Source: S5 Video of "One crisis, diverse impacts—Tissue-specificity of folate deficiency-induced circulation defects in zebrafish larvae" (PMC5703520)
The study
The authors use a zebrafish line, Tg(hsp:EGFP-γGH), in which heat shock (38–39°C, 1 h, at 9 and 24 hours post fertilization) induces γ-glutamylhydrolase fused to EGFP, an enzyme that leads to folate leaving cells. They examine blood formation, the heart and the vessels, and test compounds for rescue.

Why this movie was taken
It is the control recording of the cardiac chamber, paired with one of a folate deficient larva. Controls are defined as heat-shocked transgenic larvae without fluorescence. One living larva, 3 days post fertilization, is mounted in 3% methyl cellulose; the caption gives a dorsal view with anterior to the right. It is a single-panel transmitted-light movie with no fluorescent marker. The methods give 60 frames/s for cardiac recordings, but about half the frames in this file are duplicates, so the real interval is unsure. No clock or scale bar is visible in the supplied frames.

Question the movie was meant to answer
What do the shape, size and motion of the cardiac chamber look like in a control larva at this stage?

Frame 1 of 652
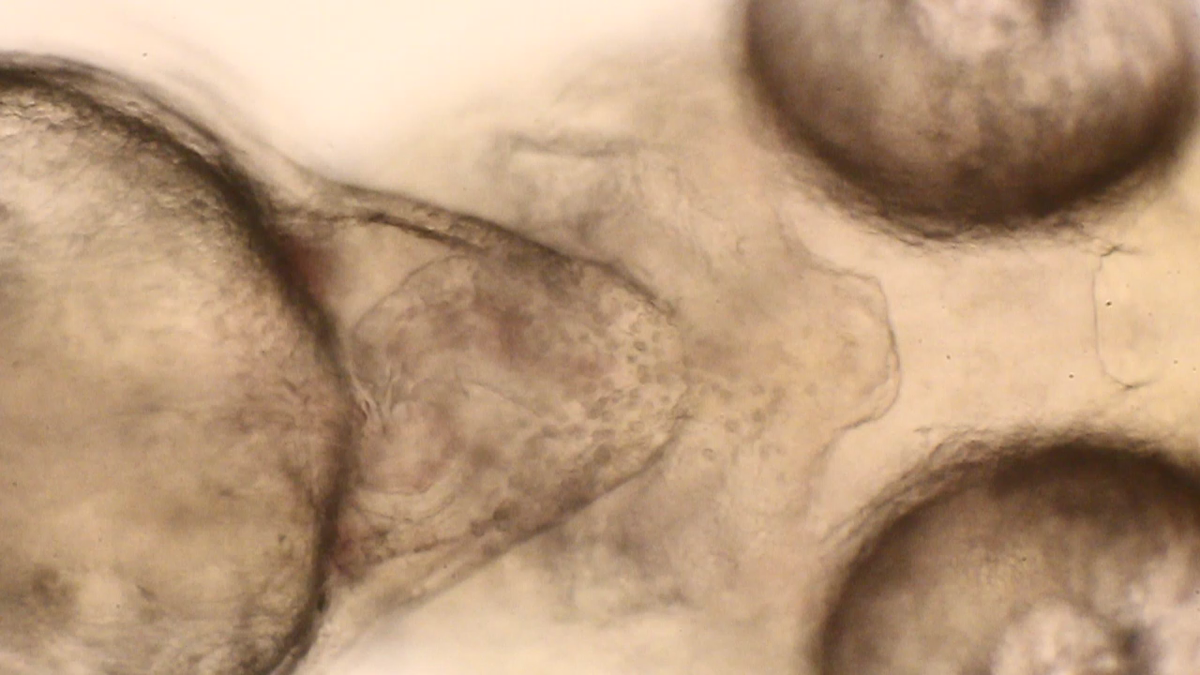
The embryonic heart is a two-chambered pump lying in the pericardial cavity between the yolk and the jaw. In zebrafish at this age, venous blood crosses the yolk to the sinus venosus, fills the thin-walled atrium, passes the atrioventricular canal into the more muscular ventricle, and leaves through the outflow tract toward the gill arches. Pacemaker cells at the inflow normally set the rhythm, and the delay at the canal lets the atrium empty first. Folate supplies one-carbon units for nucleotide synthesis and methylation, so its loss could affect dividing blood precursors or heart growth; this larva, lacking the induced fusion enzyme, gives the baseline.

Here the heart sits in a tapering cavity against the large yolk, with the pigmented eyes flanking the head. Its curved walls fill most of that space, leaving only modest clear fluid, so there is no obvious pericardial swelling. Reddish tints within the heart and along the yolk border probably mark haemoglobin-bearing blood in the chambers and inflow veins. The small round profiles near the cavity's anterior tip could be blood cells or overlying surface cells. The chambers overlap, so I cannot yet assign atrium and ventricle, and one frame cannot show the beat's phase or rate.

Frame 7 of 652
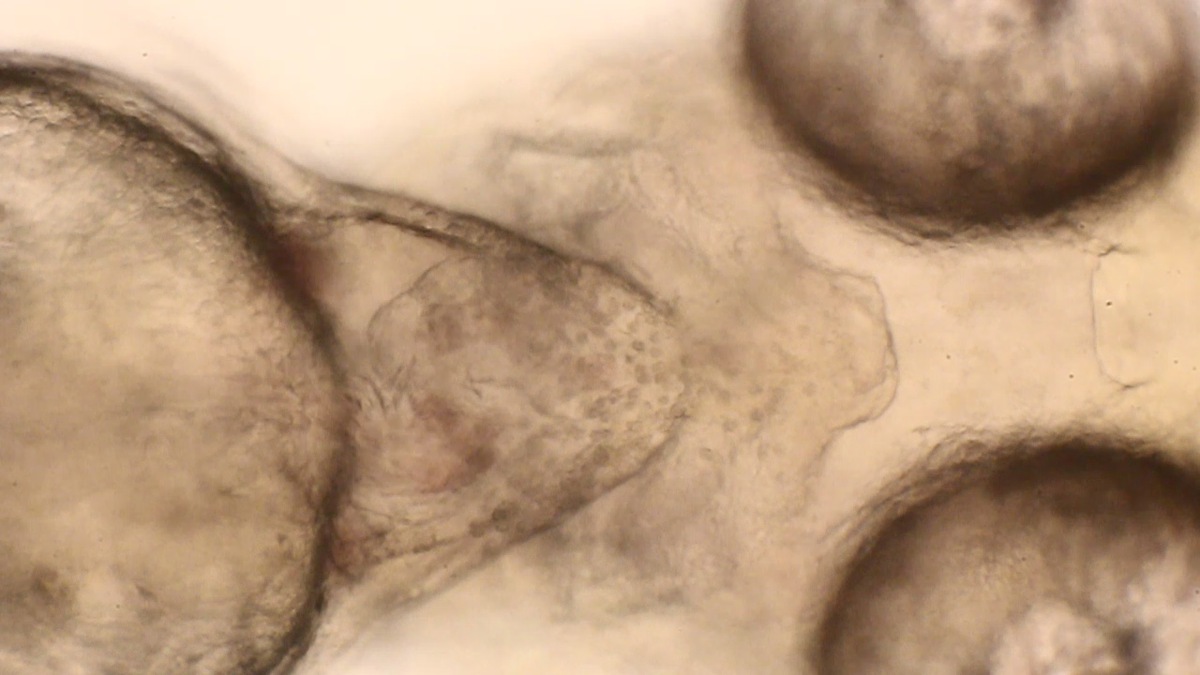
The heart is beating, and its two chambers are in opposite phases: one squeezes while the other fills. The chamber on one side draws its outer wall inward, away from the yolk, and its reddish blood shrinks to smaller patches inside a broad pale wall. Over the same frames its neighbour reddens and its blood pool spreads forward, with most of the change in the first few frames. I read the first as the ventricle ejecting, since the pale rim looks like thick myocardium, and the second as the atrium taking in venous blood. The reverse, an atrium emptying into a filling ventricle, is not excluded until the flow path is clear.

The folds between the chambers beside the yolk shift with the beat and may be tissue at the atrioventricular canal. The small round profiles near the anterior tip barely move, so they are more likely surface cells than circulating blood.

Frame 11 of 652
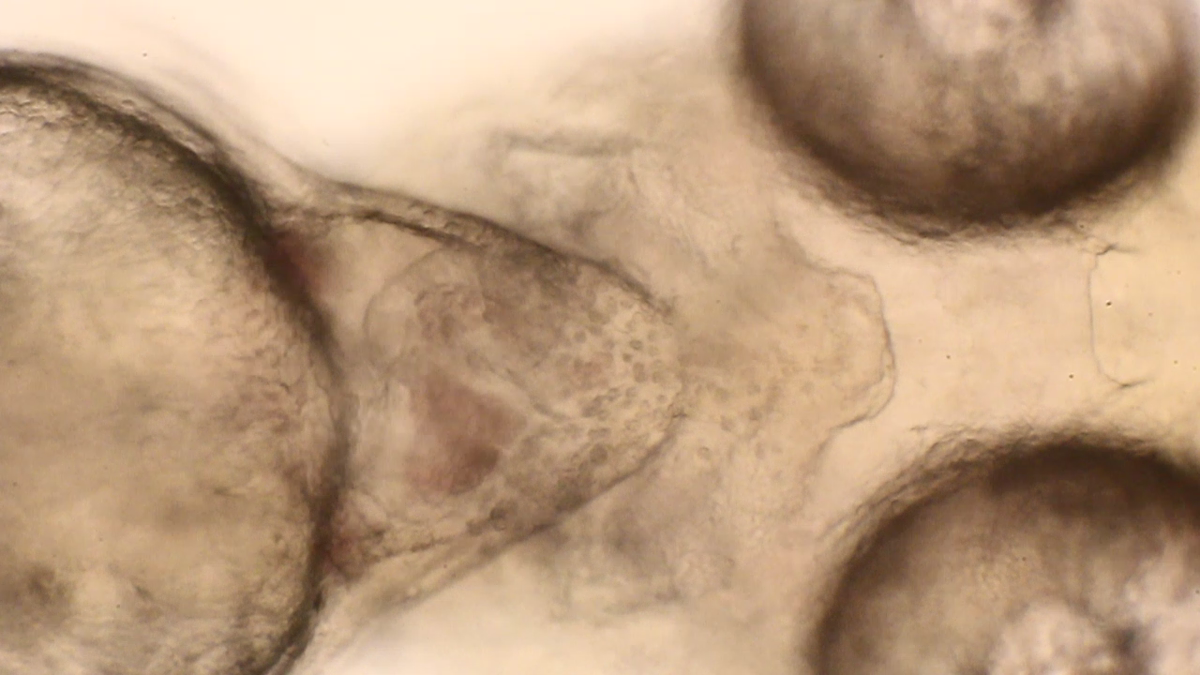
The heart moves on in its cycle: the chamber that was squeezing has begun to relax, and its neighbour now holds a dense, compact blood pool. The relaxing chamber regains a patch of reddish blood early in the interval, and its outer wall swings back toward the yolk to about where it stood in the first frame. This recoil comes before any blood is seen entering from the neighbour, so the muscle is probably relaxing rather than simply being pushed out. In the neighbour, loose pink streaks near the yolk gather into a darker wedge farther forward, leaving a pale zone on the yolk side. The wedge could be a chamber near full, or one whose rear wall has started pushing blood forward; a darker pool means a deeper or more packed blood column, not necessarily a larger volume.

The folds beside the yolk have largely smoothed, so they may be slack chamber wall rather than canal tissue. My chamber labels also need caution: zebrafish atria usually lie to the left, and a truly dorsal view would make the relaxing chamber the atrium, whereas a ventral view would support my reading. No blood is seen crossing between the chambers to settle it.

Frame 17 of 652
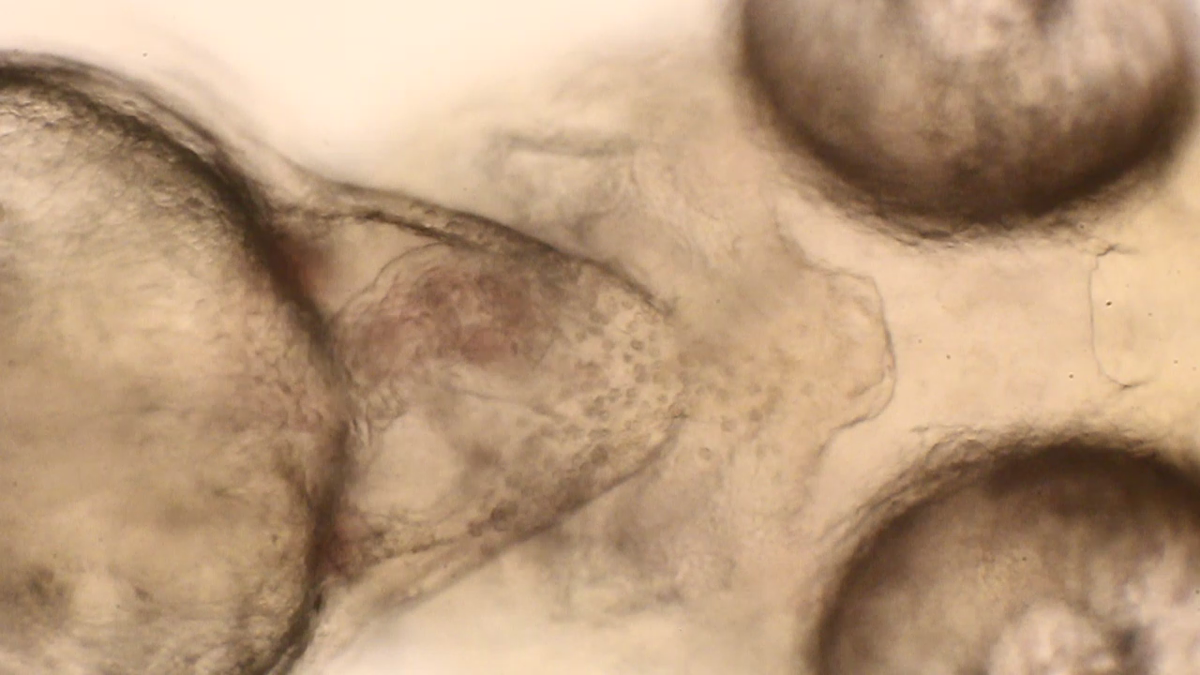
The atrium contracts and empties into the relaxed ventricle, giving the flow path that was missing. The dense wedge of blood collapses abruptly into a faint band slanting toward the other chamber, which reddens at the same moment. The receiving chamber then stays full, its outer wall bulging back toward the yolk. Its lumen still looks mottled with blood, with no sign yet of ejection. This fast transfer then hold supports the first labels, atrium emptying and ventricle filling, and so suggests a ventral rather than dorsal view. The band presumably marks the atrioventricular canal, though it is seen only briefly.

The pale zone on the yolk side of the wedge was therefore probably the atrial rear wall already pushing forward. It is now a clear window, perhaps pericardial fluid occupying the space the shrunken atrium gave up, or a lumen nearly free of red cells. Folds beside the yolk return as the atrium empties, so they are probably gathered atrial or inflow wall. Blood remains along the yolk margin, but the atrium is not yet visibly refilling.

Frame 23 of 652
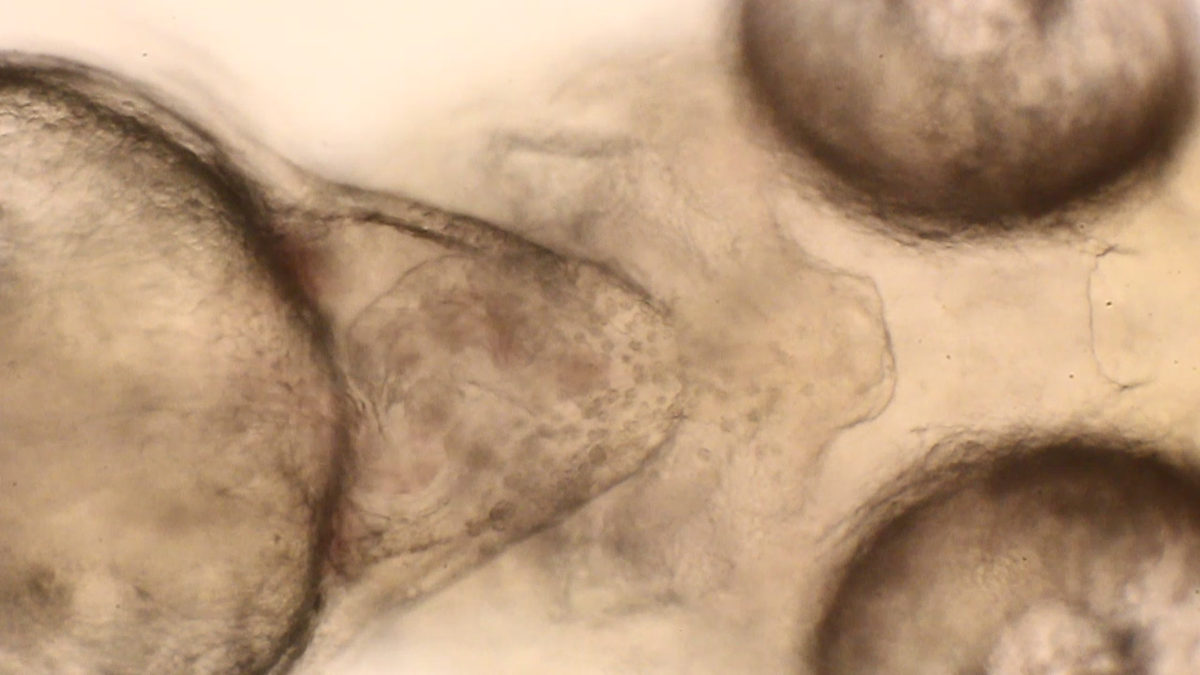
The ventricle now ejects, and the atrium begins to refill before that ejection looks complete. Ventricular blood first draws forward, away from the yolk, into a denser pool. The pool then shrinks to a narrow streak, and a separate reddish patch appears toward the anterior tip of the cavity, where the outflow tract should lie. The outer wall has already drawn in by more than half of the distance it travelled in the first beat, and the pale rim inside it broadens, as expected if the myocardium shortens and thickens inward. Blood leaving forward, not back toward the atrium, strengthens the ventricle label and implies that the atrioventricular canal is closed, though no valve is resolved.

In the atrium, faint pink blood enters the formerly clear window, and curved wall lines sweep out around it near the yolk margin. The window is therefore probably space that the relaxing atrium re-expands into, fed from the inflow. Ventricular contraction may help draw this blood in, but atrial relaxation alone could explain it.

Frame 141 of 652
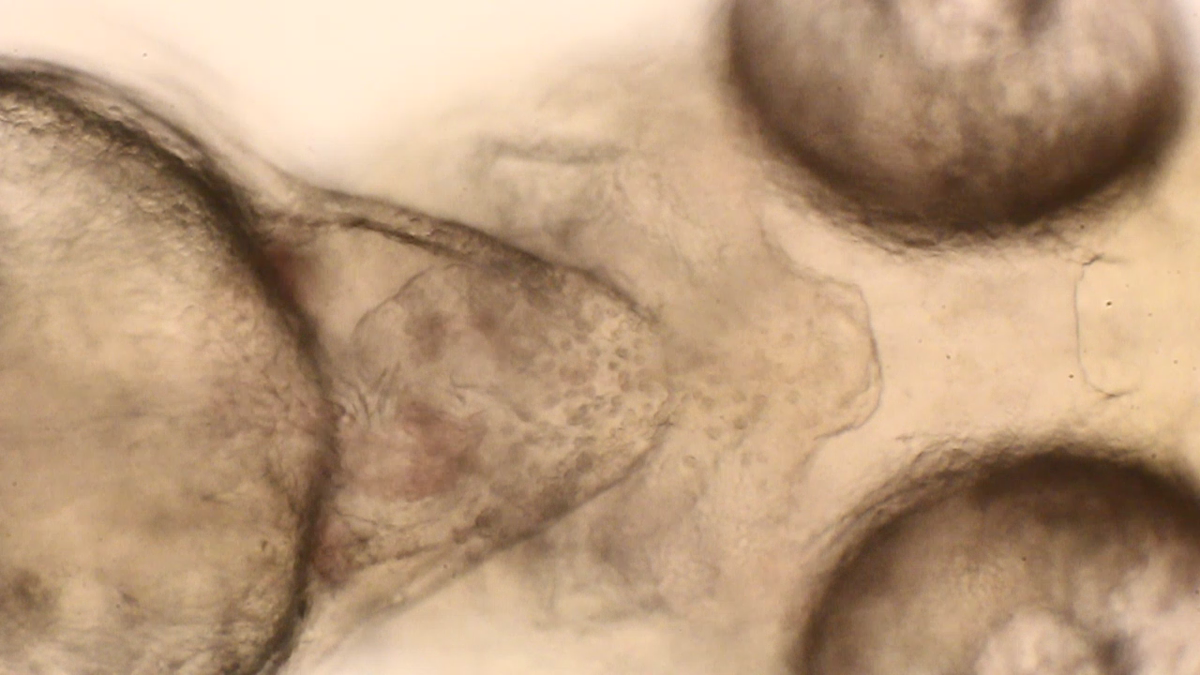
The heart is still running the same steady cycle after several more beats, and atrium and ventricle keep their alternation and overall shape. Atrial emptying is the fast step: within a few frames its dense wedge of blood streams across and fills the ventricle, leaving a clear atrium. The ventricle holds that blood briefly, then ejects more gradually, shrinking to a small residual patch while the atrium refills. The full sequence takes about 22 file frames, roughly 160 beats per minute if these play at 60 per second, which is uncertain.

The atrium stays clear as the ventricular pool first shrinks, which argues against obvious backflow and suggests that the canal closes, probably by its endocardial cushions. The narrow pericardial space has not swollen, so this control shows no sign of failing output.

The folds beside the yolk keep step with the beat. They are sharp while the ventricle empties and the atrium is part filled, fade only when the atrium is full, and reappear as it empties. Wall that is slack around a small atrium and stretched around a full one would do this, so gathered atrial or junctional wall remains likely. The blood crosses forward of them, so they are not the open channel itself.

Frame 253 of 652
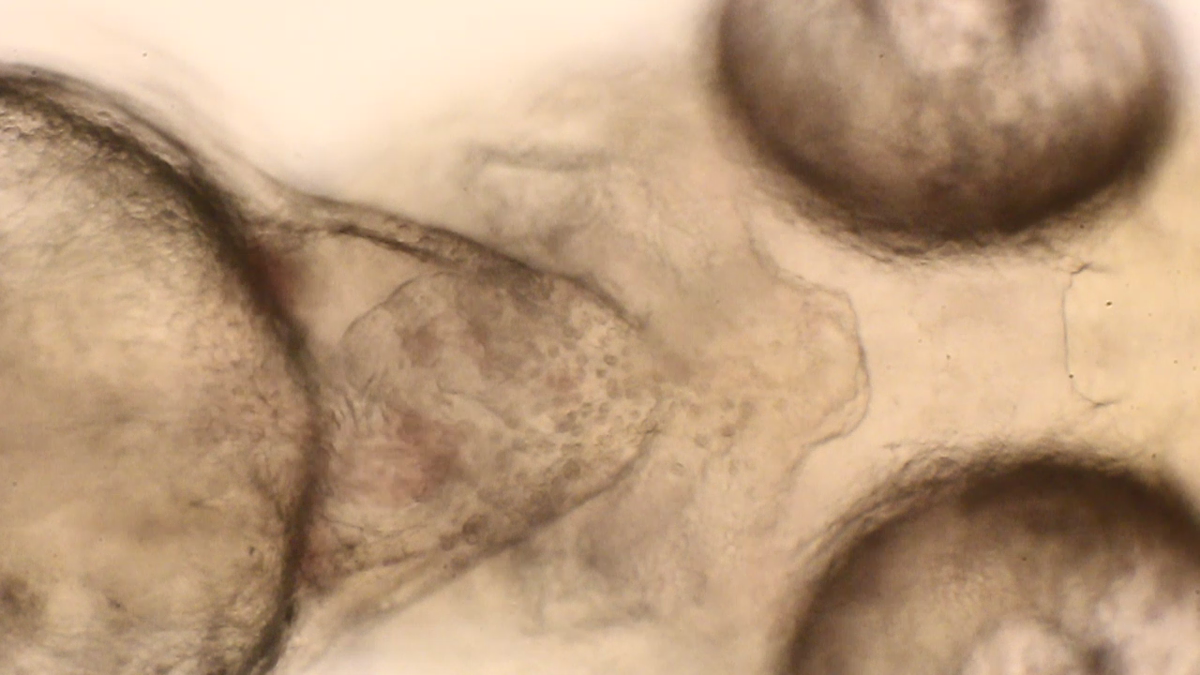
The heart keeps the same rhythm and chamber shape five or so beats later: the current frame falls at nearly the same phase as the earlier one, with a small ventricle and a filling atrium, and a beat still takes about 22 file frames. Steady pacing and venous return would give this repeatability. Reddish pools where the yolk meets the body wall persist on both sides throughout the beat, probably the common cardinal veins bringing blood to the sinus venosus.

During atrial emptying, one band of blood briefly spans both chambers, the clearest sign yet of an open canal. The folds beside the yolk almost vanish just before this, when the atrium is fullest; as the band crosses they are back as a few thin, tilted lines. They are therefore probably wall at the junction that stretches over the full atrium and slackens once blood leaves. The ventricle keeps some blood after ejecting, so emptying is incomplete, and the pericardial space remains narrow.

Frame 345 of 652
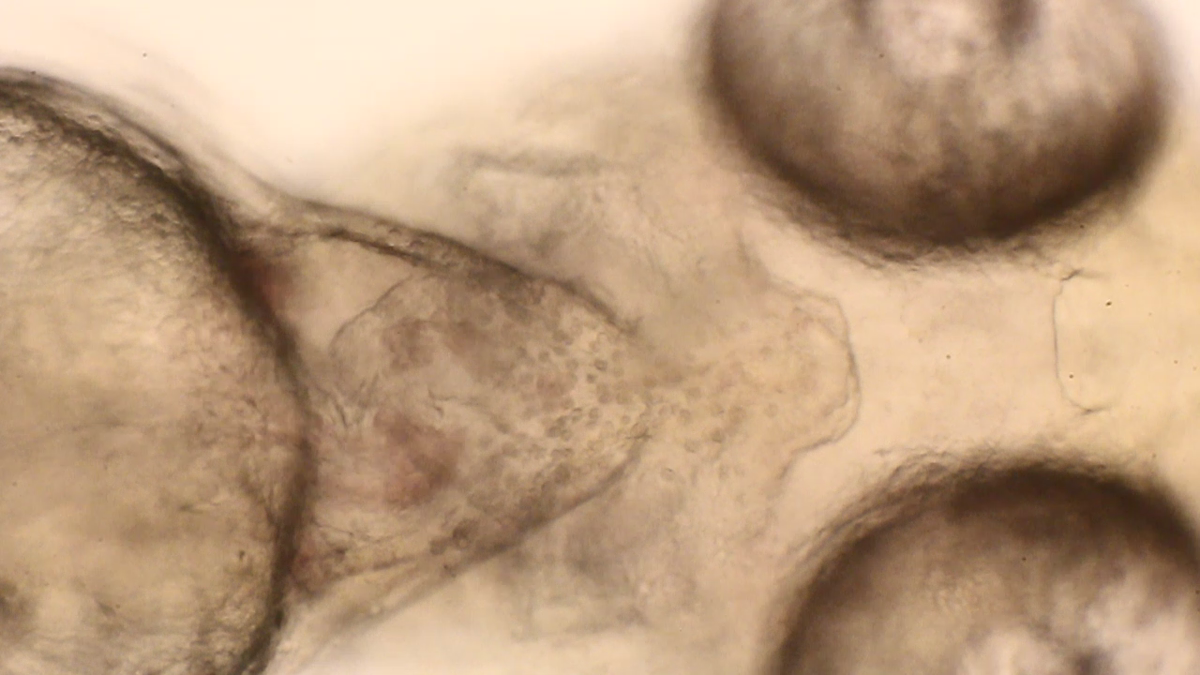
The heart keeps its rhythm and form about four beats on: a full cycle still takes about 22 file frames, and the chambers' shape and the narrow pericardial space are unchanged. That points to stable pacing and venous return, the baseline this control is meant to supply.

The ventricle's blood looks coarsely grained when the chamber is full, probably because packed red cells nearly stop between filling and ejection; it is smoother during atrial transfer, when motion would blur the cells. As the ventricle then empties, pink blood appears first beside the yolk margin and gathers into a rounded atrial pool, while some ventricular blood remains. This supports filling from the yolk side, and the detached pool argues against backflow as its main source, though a small leak could be missed.

The folds are again faintest just before transfer, with the atrium full, and visible as blood crosses, so the wall there bends and regathers rather than disappearing.

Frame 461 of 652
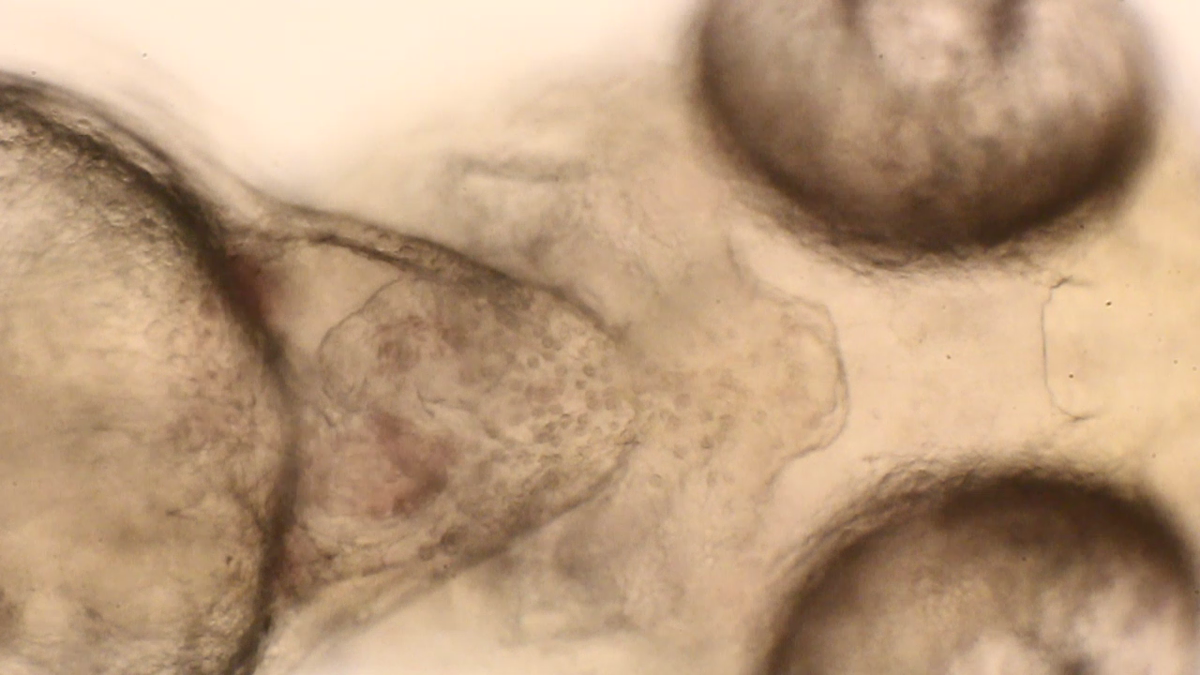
The heart is unchanged in form and rhythm about five beats on: atrium and ventricle alternate every 22 or so file frames, and the pericardial space is still narrow. The chambers are therefore clearing what they receive, with no progressive dilation or fluid build-up.

Atrial contraction seems to travel from the inflow end toward the canal. A pale zone opens on the yolk side while blood ahead is still packed and reaching toward the ventricle, as expected if pacemaker cells at the atrium's venous pole start the beat, where the dominant pacemaker lies at this age (PMC7914448). Late in the cycle, with the atrium nearly full, the ventricle's residual blood becomes a denser patch before any atrial squeeze, and its outer wall has begun to move back outward. Early relaxation therefore probably draws in or regathers a little blood, although slight reflux from the outflow tract would look similar.

The folds beside the yolk are nearly gone here, with the atrium almost full and blood not yet crossing. That is the same timing as in earlier beats.

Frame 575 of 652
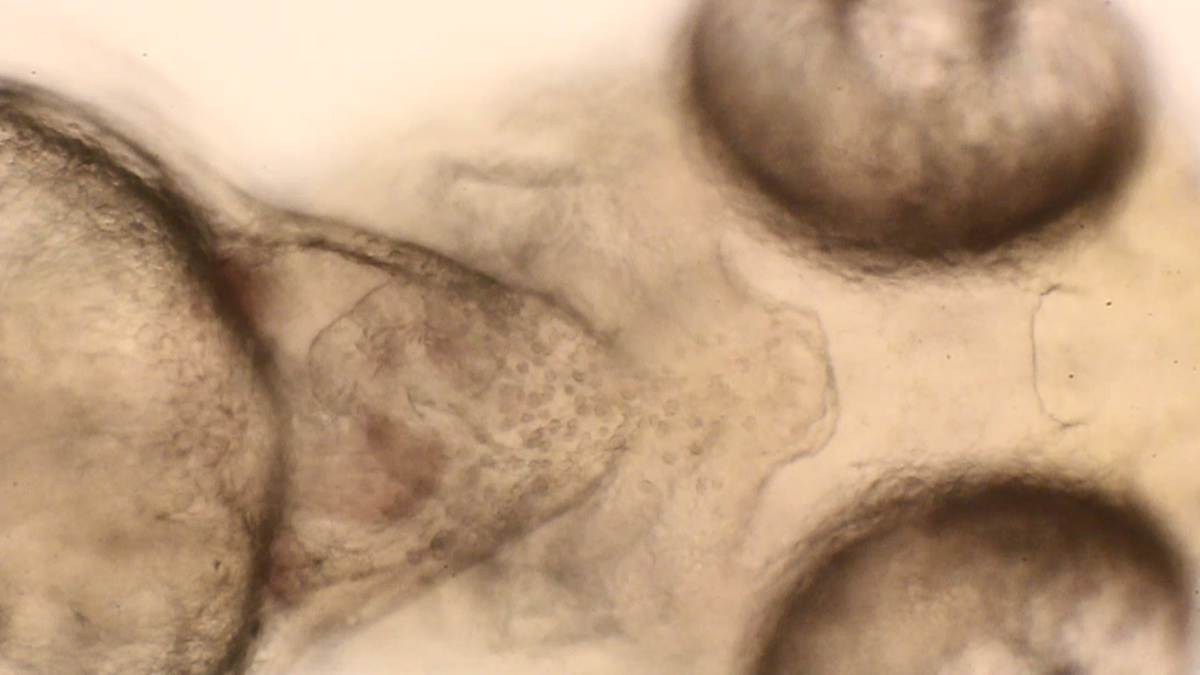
The heart still keeps its form and rhythm about five beats on, with the same 22-frame cycle and narrow pericardial space. This control therefore shows neither progressive chamber dilation nor visible fluid build-up.

The ventricle takes on most of its blood during the atrial squeeze. While the atrium refills over roughly half the cycle, the ventricle holds only patchy, slightly regathering blood; it then fills within about three frames as the atrium clears. The ventricle is not idle before that: its outer wall begins to swing back toward the yolk several frames earlier, about a third of its full travel, so the muscle is relaxing while little blood enters. Adult zebrafish ventricles also fill faster during atrial contraction than in early relaxation (PMC6527763), and early chick ventricles behave as rather stiff chambers (PMC7344498), so stiffness is a possible reason here, not a measured one.

Returning blood packs at the atrium's forward edge with paler blood behind it while the atrium is still filling, so a dense front alone is weaker evidence for an inflow-to-canal contraction wave than I suggested. The folds persist with an empty or filling atrium and fade as it fills, again favouring stretched atrial or junctional wall.

